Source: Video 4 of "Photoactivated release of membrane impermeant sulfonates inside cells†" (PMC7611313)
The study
The authors attach light-removable caging groups (TFNB) to the two sulfonates of the red fluorescent dye sulforhodamine B, which by itself is known to be cell impermeable. They load cultured cells with this caged dye (BCSR 2, also called diester 2) and test its uptake and its response to light.

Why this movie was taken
It is a test of targeting the excitation light to chosen cells. The cells are probably HEK 293T, as in the companion videos; this video's own caption does not name the line. The single greyscale channel is rhodamine-type dye fluorescence, and the 555 nm light used for imaging is also the test illumination. The initial field of view was exposed to this light before the recording; cells outside it had not been imaged before. The field of view changes during the movie. The printed clock runs from 0 to about 39.9 s over 400 frames (about 0.1 s apart). Scale bar 40 µm.

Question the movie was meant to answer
How does the dye's fluorescence compare between cells in the previously illuminated field and cells outside it?

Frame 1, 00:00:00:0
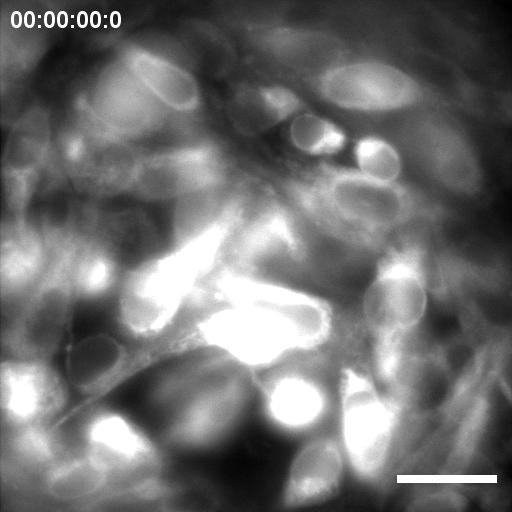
These cultured cells have been loaded with a dye whose membrane permeability should change when it is uncaged. Free sulforhodamine B carries two negatively charged sulfonates that keep it from crossing the lipid bilayer; adding sulfonates likewise kept other rhodamines out of living HEK293T cells (PMC9346974). In BCSR 2, TFNB esters mask both, leaving a lipophilic, probably cationic rhodamine that can enter cells. Light should cleave the esters and restore the sulfonates, and the freed dye would then tend to stay in the cell where it was released. Companion Video 3, captioned HEK 293T, shows nearly this same field: it starts dim and becomes at least 2.2-fold brighter over 109 s of 555 nm light, so uncaging brightens the cell as well as changing the dye's charge. The experiment asks whether that happens only in cells that received the light.

The cells now hold strong intracellular dye signal, close to the level they had reached at the end of Video 3. It fills much of the cytoplasm, while many nuclei stand out as dimmer ovals, some with a brighter rim that suggests dye at the nuclear envelope or surrounding endomembranes. Cells differ greatly: several clustered or rounded ones saturate the detector, while neighbours are faint, perhaps because of unequal uptake, cell thickness or health, with out-of-focus cells adding haze. The earlier rise shows that much of this brightness came from light; the comparison with unexposed cells is still to come.

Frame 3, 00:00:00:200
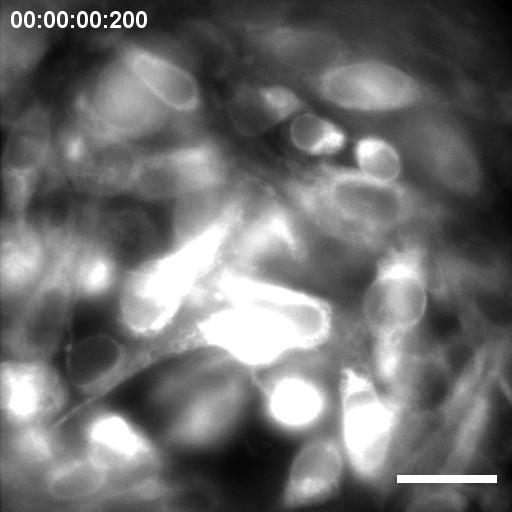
The dye-loaded cells hold their signal steady over these 0.2 s. Neither the cytoplasm nor the dimmer nuclei brighten or fade visibly, and no dye visibly spreads from the brightest cells into their faint neighbours. Any uncaging or bleaching under the 555 nm light is therefore too slow or too small to see over this interval, although the saturated cells could hide a change in either direction.

This steadiness is what I would expect if the earlier exposure had already released much of the dye and its restored sulfonates were holding it inside the cells. It is not proof, because 0.2 s is too short to test retention, and caged dye bound to membranes could look just as stable. It does give a baseline for these pre-exposed cells, to set against cells that have not yet seen the light.

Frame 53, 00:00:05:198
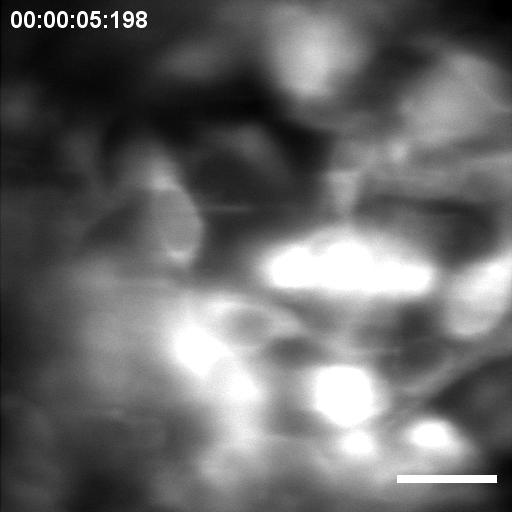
The pre-exposed cells hold their dye and change only slowly through about 3.5 s of further 555 nm light. Unsaturated cells all brighten together by about 0.3% per second, too little to see by eye, and nothing bleaches. The same cells were still rising at about this rate when companion Video 3 ended, so a small remainder of caged dye is probably still being released, although a slow lamp drift would look the same here. The field then moves, so the new brightness pattern reflects different cells rather than dye moving between them. Several exposed cells and the long thin process reappear toward the right, still bright, and about two thirds of the view is now cells from beyond the original field.

Many newcomers look dim, especially farthest from the old field, as expected if their dye is still mostly caged. One cluster close to the old boundary is nevertheless saturated; it may have been reached by light spilling past the camera's view, or it may simply be heavily loaded. Stage motion and defocus smear the signal, so this contrast is only suggestive until the view settles on wholly unexposed cells.

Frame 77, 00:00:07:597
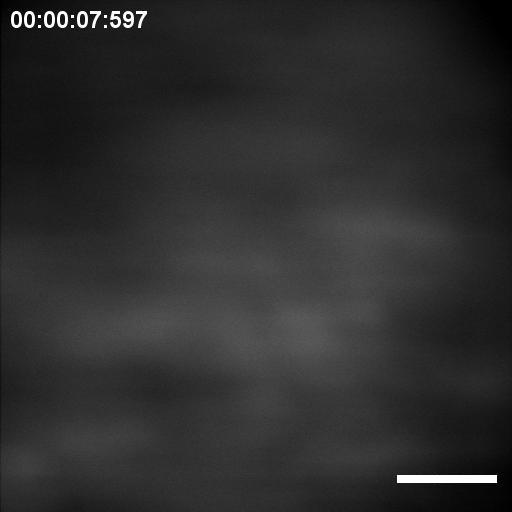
Cells farther from the pre-exposed field hold far less fluorescent dye, as expected if the TFNB cages in them are still largely intact. As the field moves on, the saturated cells leave first, then moderately bright neighbours, and by about 6.4 s only dim cells remain. Motion now blurs individual cells, but blur only spreads light and cannot explain the overall loss. In a nearly sharp view at about 7.2 s, cell outlines and fine, elongated texture were visible, yet no cell came close to saturation.

This strengthens the link between brightness and earlier light. The decline across the boundary also fits excitation light spilling past the original camera view, which could explain the bright cluster there. The remaining faint signal may be weakly fluorescent caged dye, a little uncaged dye or background. Poorer loading or sparser cells here remain possible; seeing these cells brighten under sustained light would test that, but each has been in view too briefly.

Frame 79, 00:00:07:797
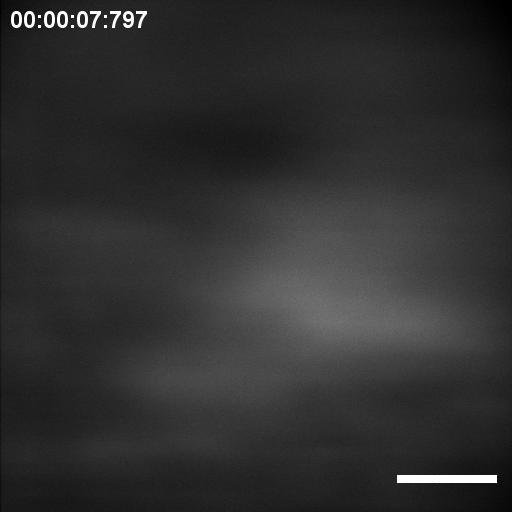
The brighter cells now coming into view carry more dye signal than their neighbours, but they need not have uncaged any during these 0.2 s. The blurred cell pattern slides leftward as the field moves, and one group passes from the right edge toward the middle of the view, where it forms the brightest patch. Dye released from its cages would instead have brightened cells that stayed in place. Some of this group's gain may also come from leaving the dimmer edge of the illumination.

The pre-exposed cells were last seen leaving to the right, so this motion may be bringing the view back toward them. The brighter group could then be partly uncaged cells near the old boundary, though a well-loaded or thick unexposed cluster would look similar. Even so, this group stays far below saturation. The cells are too smeared to tell where the dye sits inside them, so the interval adds little to the comparison.

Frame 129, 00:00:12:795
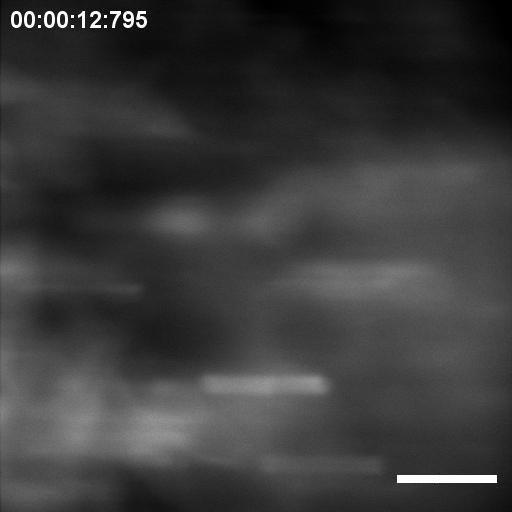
The pre-exposed cells still hold strong dye signal when the view returns to them, supporting the earlier guess that the motion was leading back. By 8.6 s saturated clusters reappear, and at 9.5 s cells with dark nuclei and bright rims surround what looks like the same long process. No gross dye loss is evident after a few seconds out of view, as expected if restored sulfonates trap it, though saturation would hide a modest leak.

The view then continues past them, probably to the opposite flank, and fluorescence falls again. At 12.0 s a few thin cells and fine, elongated texture are in focus yet far dimmer, so blur cannot explain the drop. These dim cells are brightening: while the view rests on them from 11.3 to 12.0 s, their signal climbs by about 1.9% per second, some six times faster than the pre-exposed cells did earlier. The gain is only about 1%, too small for the eye, but it is what largely intact cages starting to open should give; the pre-exposed cells rose by about 1.5% per second when first lit in companion Video 3. Dim cells on both flanks also make a chance patch of poor loading less likely. By 12.8 s the view recrosses cells passed at 10.3 s, too smeared to compare.

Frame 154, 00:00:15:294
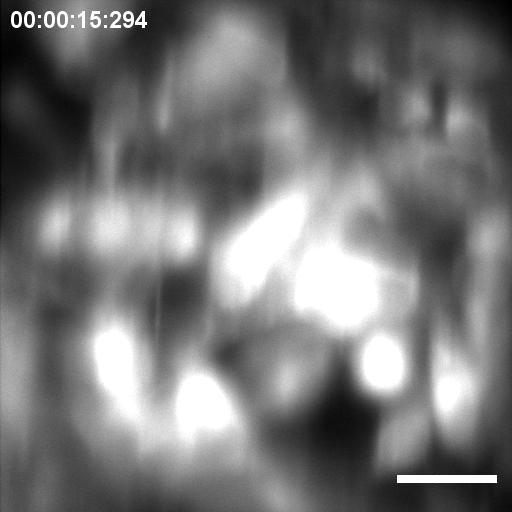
The pre-exposed cells still hold strong dye signal about 14 s into the recording, after two trips out of view. Fluorescence climbs again as the view crosses back from the dim flank, where a nearly sharp moment at 13.2 s shows intermediate cells near the boundary. By 14.0 s most of the original field is back in focus, displaced by about 35 µm, with saturated clusters, the long thin process and dim nuclei with brighter rims. Until about 14.9 s these cells gain only about 0.5% per second, much slower than the dim flank, as expected if most of their cages are already open. The gaps beside the brightest ones stay dark, so no gross leakage is evident. That fits dye trapped by its restored sulfonates, although membrane-bound dye could also stay put.

Faint cells sit directly beside saturated ones despite roughly similar light, so loading, thickness or health must also set brightness. Light history therefore shows best in the regional contrast. The smear at 15.3 s is now perpendicular to the earlier scans, so the view is probably leaving toward an untested side.

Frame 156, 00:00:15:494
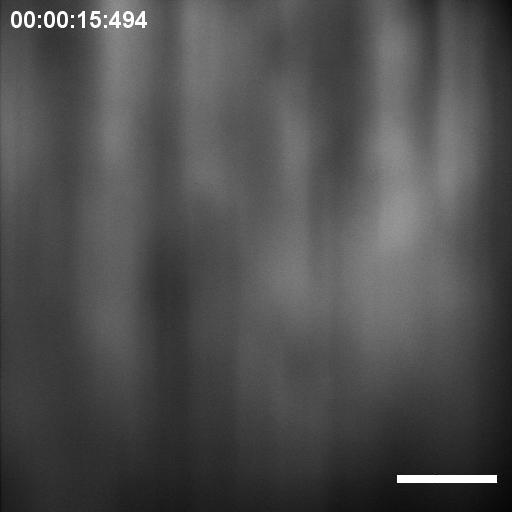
The cells coming into view on a third side of the pre-exposed field carry much less fluorescent dye, as expected if their TFNB cages are mostly intact. At 15.4 s the saturated cells and the dark gap between them are still recognisable by their spacing, shifted together toward the upper edge and smeared. By 15.5 s those cells have mostly left and the view is dim throughout, darkest on the side just entering. This confirms that the perpendicular smear marked the view's departure.

Smearing accounts for some of the lost peak brightness, but not for the drop across the whole view. Bleaching or leakage is also unlikely, because the same cells were steady for seconds under this light and the loss took only about 0.1 s. The regional contrast therefore gains support in another direction, provisionally: no cell outline is resolved, so sparse or poorly loaded cells remain possible, and the exposure is too brief to test uncaging.

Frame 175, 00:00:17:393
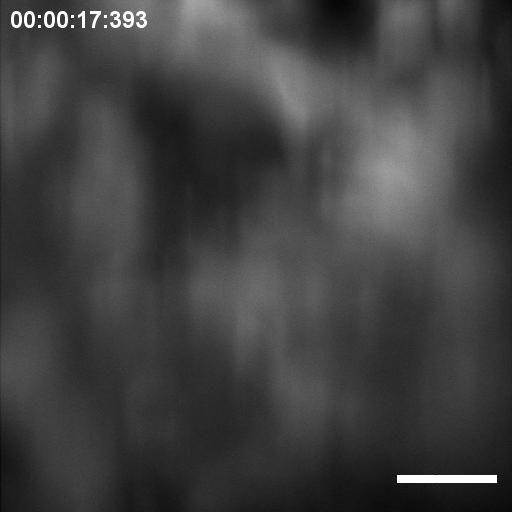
The cells on this third side are crowded and intact but hold little fluorescent dye, so sparse cells no longer explain the dimness. While the view rests here from about 15.8 to 17.1 s, neighbouring cells are resolved, several with dim oval nuclei inside brighter cytoplasm, yet none approaches saturation. That intracellular pattern suggests some dye did enter, probably mostly still caged, although weaker loading remains possible. The brightest cells lie on the side nearest the pre-exposed field, which fits light spilling past its edge, or simply thicker or better-loaded cells.

These cells are slowly uncaging under the imaging light. In the stillest part of this rest, 15.8 to 16.5 s, their signal rises by about 1.6% per second, some three to five times the rate in pre-exposed cells and close to the start of companion Video 3. The total gain is only about 1%, so they still look dim and unchanged; full release at this intensity must take far longer than this. By 17.4 s the recognisable bright cells have shifted away from the old field's side, so the view is probably heading back toward it.

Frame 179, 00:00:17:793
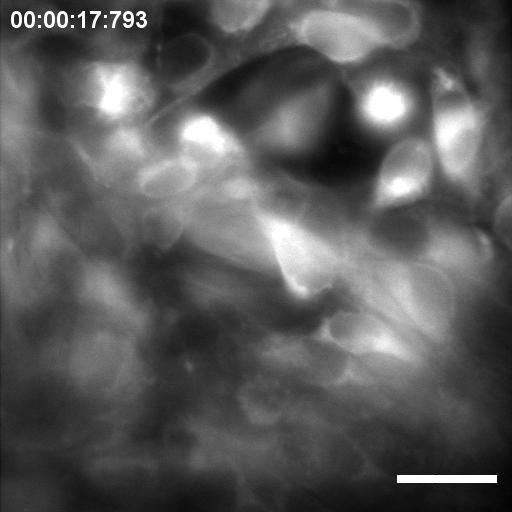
The pre-exposed cells have again kept their dye: as the view returns, saturated cells reappear around what looks like the same dark gap that left at 15.4 s. The rise in signal by 17.6 s comes from these cells entering and the motion blur ending, and the later crispness from focus; neither indicates new uncaging.

The view now straddles the probable boundary. Strongly fluorescent cells lie on the old field's side, and crowded, dimmer cells on the third side. Seeing both at once makes a change in lamp or camera settings an unlikely cause of the contrast, although softer focus and weaker edge illumination exaggerate it. Brightness falls unevenly, with a few bright cells among moderate ones, as expected if stray light and variable loading both contribute.

In one cell beside the gap, dye is concentrated at one end, next to a dimmer oval that is probably the nucleus. This suggests retention in cytoplasm or endomembranes. The gap stays dark, again arguing against gross leakage.

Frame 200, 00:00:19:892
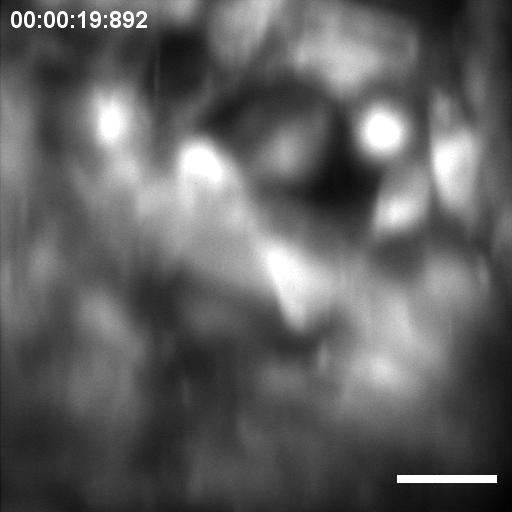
The cells on the two sides of the probable boundary respond differently to the same light. From 18.0 to 19.1 s, the dimmer cells on the third side brighten by about 1.0% per second, while the unsaturated cells on the old field's side rise by only about 0.3%. Both lie in one view, so a drifting lamp cannot explain the difference, and the dim side gains more in absolute signal too, so haze from its bright neighbours cannot either. This is what uncaging should look like: cells with many intact cages still have dye to release, whereas pre-exposed cells have less left. The change is too small for the eye, and low dye content alone would not produce a faster relative rise.

The bright cells around the gap neither fade nor lose dye visibly. The diffuse patch inside the gap keeps its shape, so it is more likely an out-of-focus cell than dye leaking out. The saturated round cell beside the gap may owe part of its brightness to thickness, perhaps because it has rounded up for division or is unhealthy. By 19.9 s the cells smear and shift together away from the old field's side, so the view is probably moving back into that field; their apparent softening is not dye redistribution.

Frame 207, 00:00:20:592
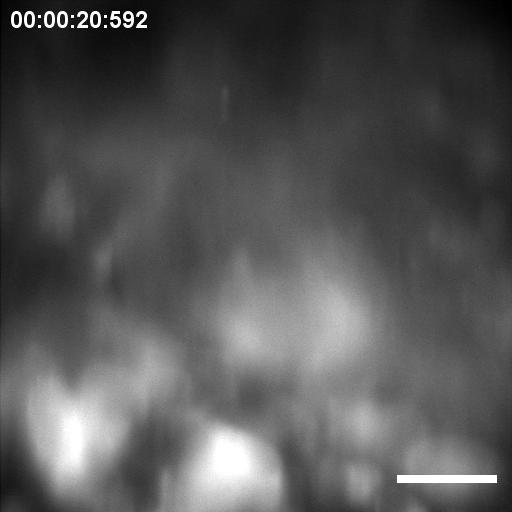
The pre-exposed cells keep their strong dye signal as the view sweeps back across their field, and the cells beyond them, probably on the side opposite the third, again hold much less. The bright cells around the gap first shift together, with more bright cells entering behind them, as predicted at 19.9 s. Their brief dimming and recovery follows the smearing, so it does not indicate bleaching or uncaging. After a heavily smeared moment near 20.4 s, saturated cells lie at the trailing edge, moderate ones ahead of them and dim tissue beyond.

If so, low signal now flanks the exposed field in four directions, which fits light-driven uncaging better than chance differences in loading. The intermediate cells again suggest spilled light near the boundary, though weaker edge illumination and defocus steepen the fall. Cell identities are lost in the smear, so the crossing is inferred, and few dim cells are resolved, so sparse or poorly loaded cells remain possible here.

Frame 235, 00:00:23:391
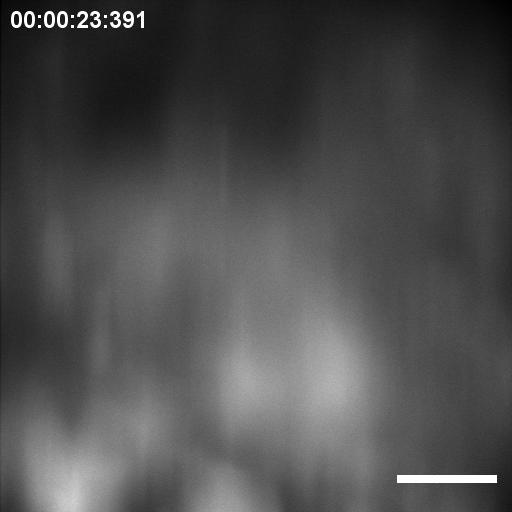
The cells on the fourth side are intact and broadly spread but hold little fluorescent dye, so a lack of cells, left open earlier, no longer explains the dimness here. From about 21.1 to 22.9 s they are mostly resolved, apart from one short stage shift. Fine, fibre-like texture runs through them, and a brighter arc probably marks dye in membranes around a nucleus. Some dye is therefore inside, perhaps mostly caged and membrane-associated; mitochondria or other organelles could produce the fibrous look. Thinness may add to the dimness. Such wide spreading is not typical of HEK 293T, although the companion video of the neighbouring field names that line.

These cells, too, are uncaging slowly: from 21.8 to 23.0 s, with the view at rest, their signal climbs by about 2% per second, several times faster than in the pre-exposed cells. The total gain of about 2 to 3% is hardly visible. The small bright punctum, perhaps a dye aggregate or vesicle, keeps its place beside the same cells. By 23.4 s brighter cells re-enter in a smear as the view turns back toward the exposed field, so that larger brightening is not uncaging.

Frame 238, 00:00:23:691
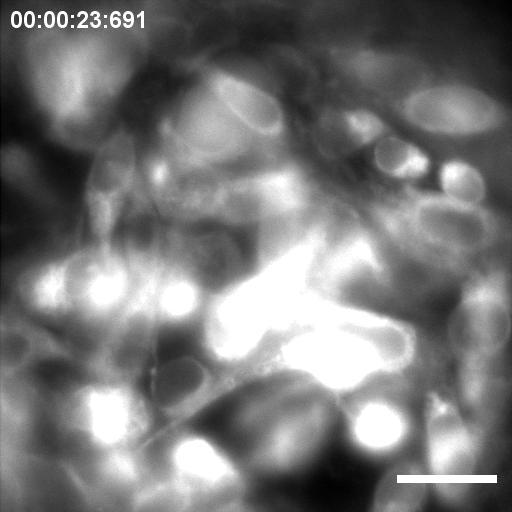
The pre-exposed cells still hold strong dye signal nearly 24 s into the recording, as the view comes back from the fourth side. Their signal climbs over 0.3 s as they slide in, and it sharpens only when motion stops, so this is arrival, not a burst of uncaging. The saturated cluster, the dark gap and the diffuse patch inside it are recognisable from before. The gap remains dark, so repeated light has still caused no gross leakage, as expected if restored sulfonates trap the dye, although saturation could hide a modest loss.

In focus, the dye fills cytoplasm and outlines dim nuclei, and the thin sheet of cell bordering the gap looks granular, perhaps from dye in vesicles or other organelles. Several small rounded cells carry it as a cap beside the nucleus. A faint cell with a dark nucleus sits next to saturated ones, so loading or health still varies under shared light. Toward the fourth side, signal falls through intermediate cells, consistent with spilled light, though weaker edge illumination contributes.

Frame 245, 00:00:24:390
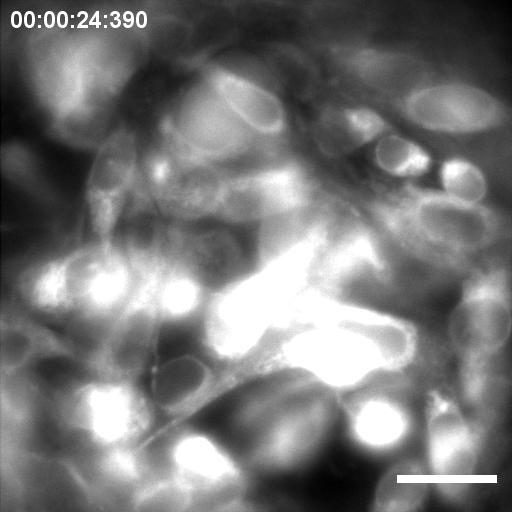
The pre-exposed cells hold their dye nearly steady through another 0.7 s of 555 nm light. The saturated cluster, the faint cell with the dark nucleus and the gap all keep their brightness, with no visible bleaching or leakage. Unsaturated cells gain only about 0.2% before the end of the interval, the slow rise expected where few cages remain, although saturation would hide change in the brightest cells.

The cells sharpen as the last of the stage motion dies away, so the crisper dye pattern is not redistribution. Rims around dim nuclei and grains in the thin sheet bordering the gap stand out more clearly and stay in place. This supports dye on or in endomembranes and small organelles, besides any free in the cytoplasm. Trapping by restored sulfonates would keep dye inside a cell but would not by itself make it granular; some may therefore be membrane-bound caged dye, or dye released inside vesicles.

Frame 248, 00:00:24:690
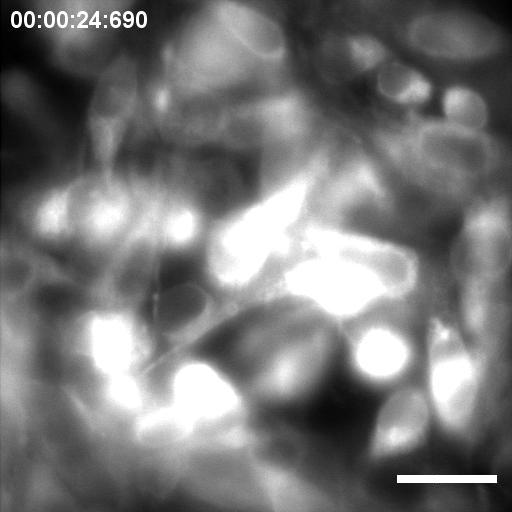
The pre-exposed cells keep their dye and their arrangement as the view shifts, probably toward the third side again. The saturated cluster, the gap with its diffuse patch and the long thin process all move together. The smear clears by 24.7 s with rims and grains back in place, so no dye has visibly redistributed.

The same cells do change in brightness, but according to where they sit in the view. Rounded and spindle-shaped cells beside the gap brighten as they move inward from the edge, while the small capped cells and the elongated saturated cell dim as they move outward. These opposite changes within 0.3 s, in cells that were steady before, point to uneven illumination (softer focus may add to the dimming), not uncaging or bleaching. This supports the earlier caution that edges exaggerate the regional contrast; however, dim cells resolved well inside the view on other sides still need another cause, probably intact cages. Cells now entering are mostly moderate or dim and out of focus.

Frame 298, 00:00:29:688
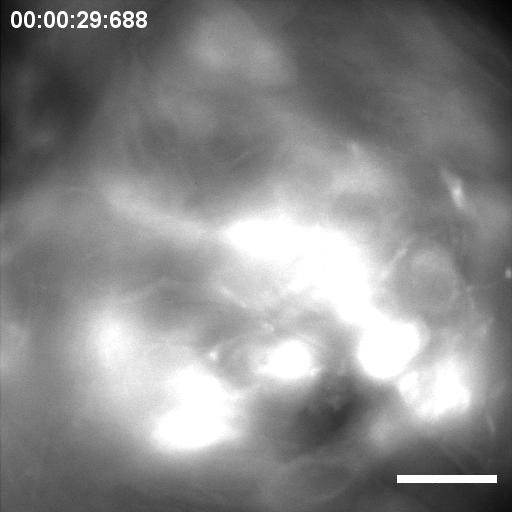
The pre-exposed cells form more than one layer, and dye-bright cells are present at several depths. Until about 25.5 s they change little, rising by about 0.7% per second, a little faster than before, probably because the view now includes some less-exposed neighbours. The focus then moves through the same place: the saturated clusters stay put while other cells sharpen around them. The diffuse patch in the gap resolves at about 25.7 s into saturated cytoplasm between two rimmed, dimmer ovals, probably two nuclei or two abutting cells; later only one oval stays sharp. This confirms the earlier guess that it was out of focus. Bright cells at different depths are what widefield light would produce, since it passes through the whole layer and could uncage dye throughout.

The gap looks hazier, but dye leakage is unlikely: nuclear rims and thin processes sharpen and soften repeatedly, with much the same view at 26.4 and 28.0 s, and again at 27.2 and 28.9 s. By 29.7 s most cells are defocused, so the haze hides any small leak. Some faint neighbours may also be dim partly because they lie at another depth, not only through loading or health.

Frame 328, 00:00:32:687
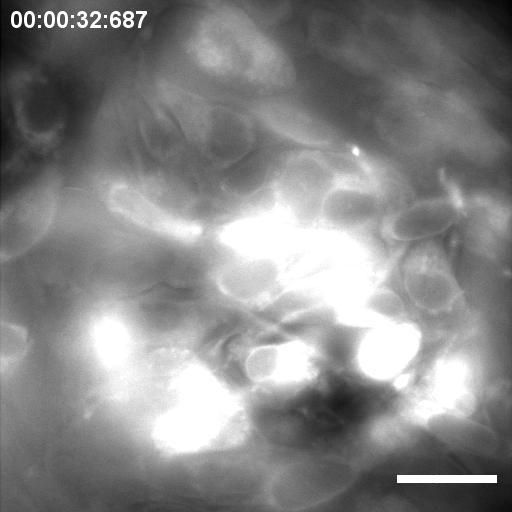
The pre-exposed cells still hold their dye through another 3 s of 555 nm light, and the apparent changes come from focusing up and down through the layer. The gap, hazy at 29.7 s, is dark by 30.2 s, hazy again at 31.7 s and darkest at 32.7 s. Leaked dye would not return this way, so this supports defocus as the cause of the haze. A thin process crossing toward the gap is sharpest around 31.2 s but blurred at 32.7 s, when nuclear rims are crisp, so it lies at a different depth from those nuclei.

In focus, dye again outlines dim nuclei, and in the cell beside the gap the saturated cytoplasm sits against a rimmed nucleus. This favours cytoplasmic and endomembrane dye, although haze prevents judging how much is nuclear. A second faint cell, with a dark nucleus and granular surround, stays faint even when sharp, so depth alone does not explain it. Unlike the faint cell seen earlier beside the gap, it lies at the margin of the view, outside the field first shown and on the edge of the field lit in companion Video 3. Less light received is therefore a likely reason, along with weaker edge illumination, loading or health.

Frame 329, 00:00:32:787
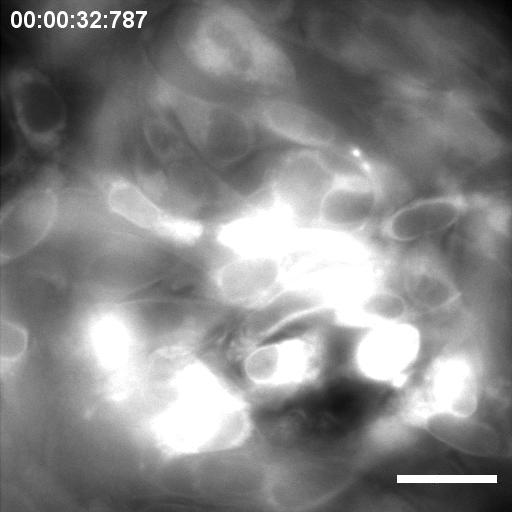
The pre-exposed cells keep their dye in place over this 0.1 s. A small further focus shift brings other parts of the layer into view, and no dye has visibly moved. In the faint cell with the dark nucleus, the perinuclear rim sharpens but the cell stays dim, which again argues that depth alone does not explain its low signal.

The elongated bright cell now resolves into a dimmer, rimmed oval, probably its nucleus, at one end and near-saturated cytoplasm at the other. That matches the cell beside the gap and supports dye held mainly in cytoplasm and around the nuclear envelope, although out-of-focus light still fills in the nuclei.

A curved, dye-lined process or cell edge sharpens above the cell beside the gap, while a strand that crossed there fades out of focus. One nuclear rim farther from the gap softens as others sharpen, so nuclei also lie at several depths. The gap stays dark, giving no sign of leakage.

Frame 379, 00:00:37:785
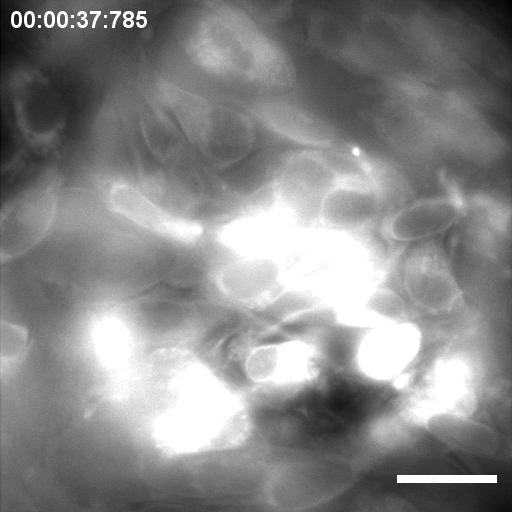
The pre-exposed cells retain their dye through another 5 s of 555 nm light, with no obvious bleaching or leakage, and keep brightening very slowly. The unsaturated cells are the useful test, because clipping cannot hide a change in them: once the focus has settled, from about 34 s, the broad cell above the cluster gains about 1% and the field as a whole about 0.3% per second, evenly across the view. The gap stays dark. This fits dye already largely released and trapped, with a small caged remainder still opening, although stable membrane-bound dye would also stay put and a slow lamp drift could contribute to so even a rise.

The visible changes come mostly before about 35 s and fit a small focus shift, after which the cells look nearly static. To the right of the saturated cluster, a cell resolves into a rimmed nucleus with streaked, dye-bearing cytoplasm above it, while the elongated cell's nuclear rim softens. Two strands now cross above the cell beside the gap, probably thin processes or cell edges at different depths. Grains sharpen around the faint cell's dark nucleus and at the edge of the large saturated cell, again suggesting some dye in vesicles or other organelles.

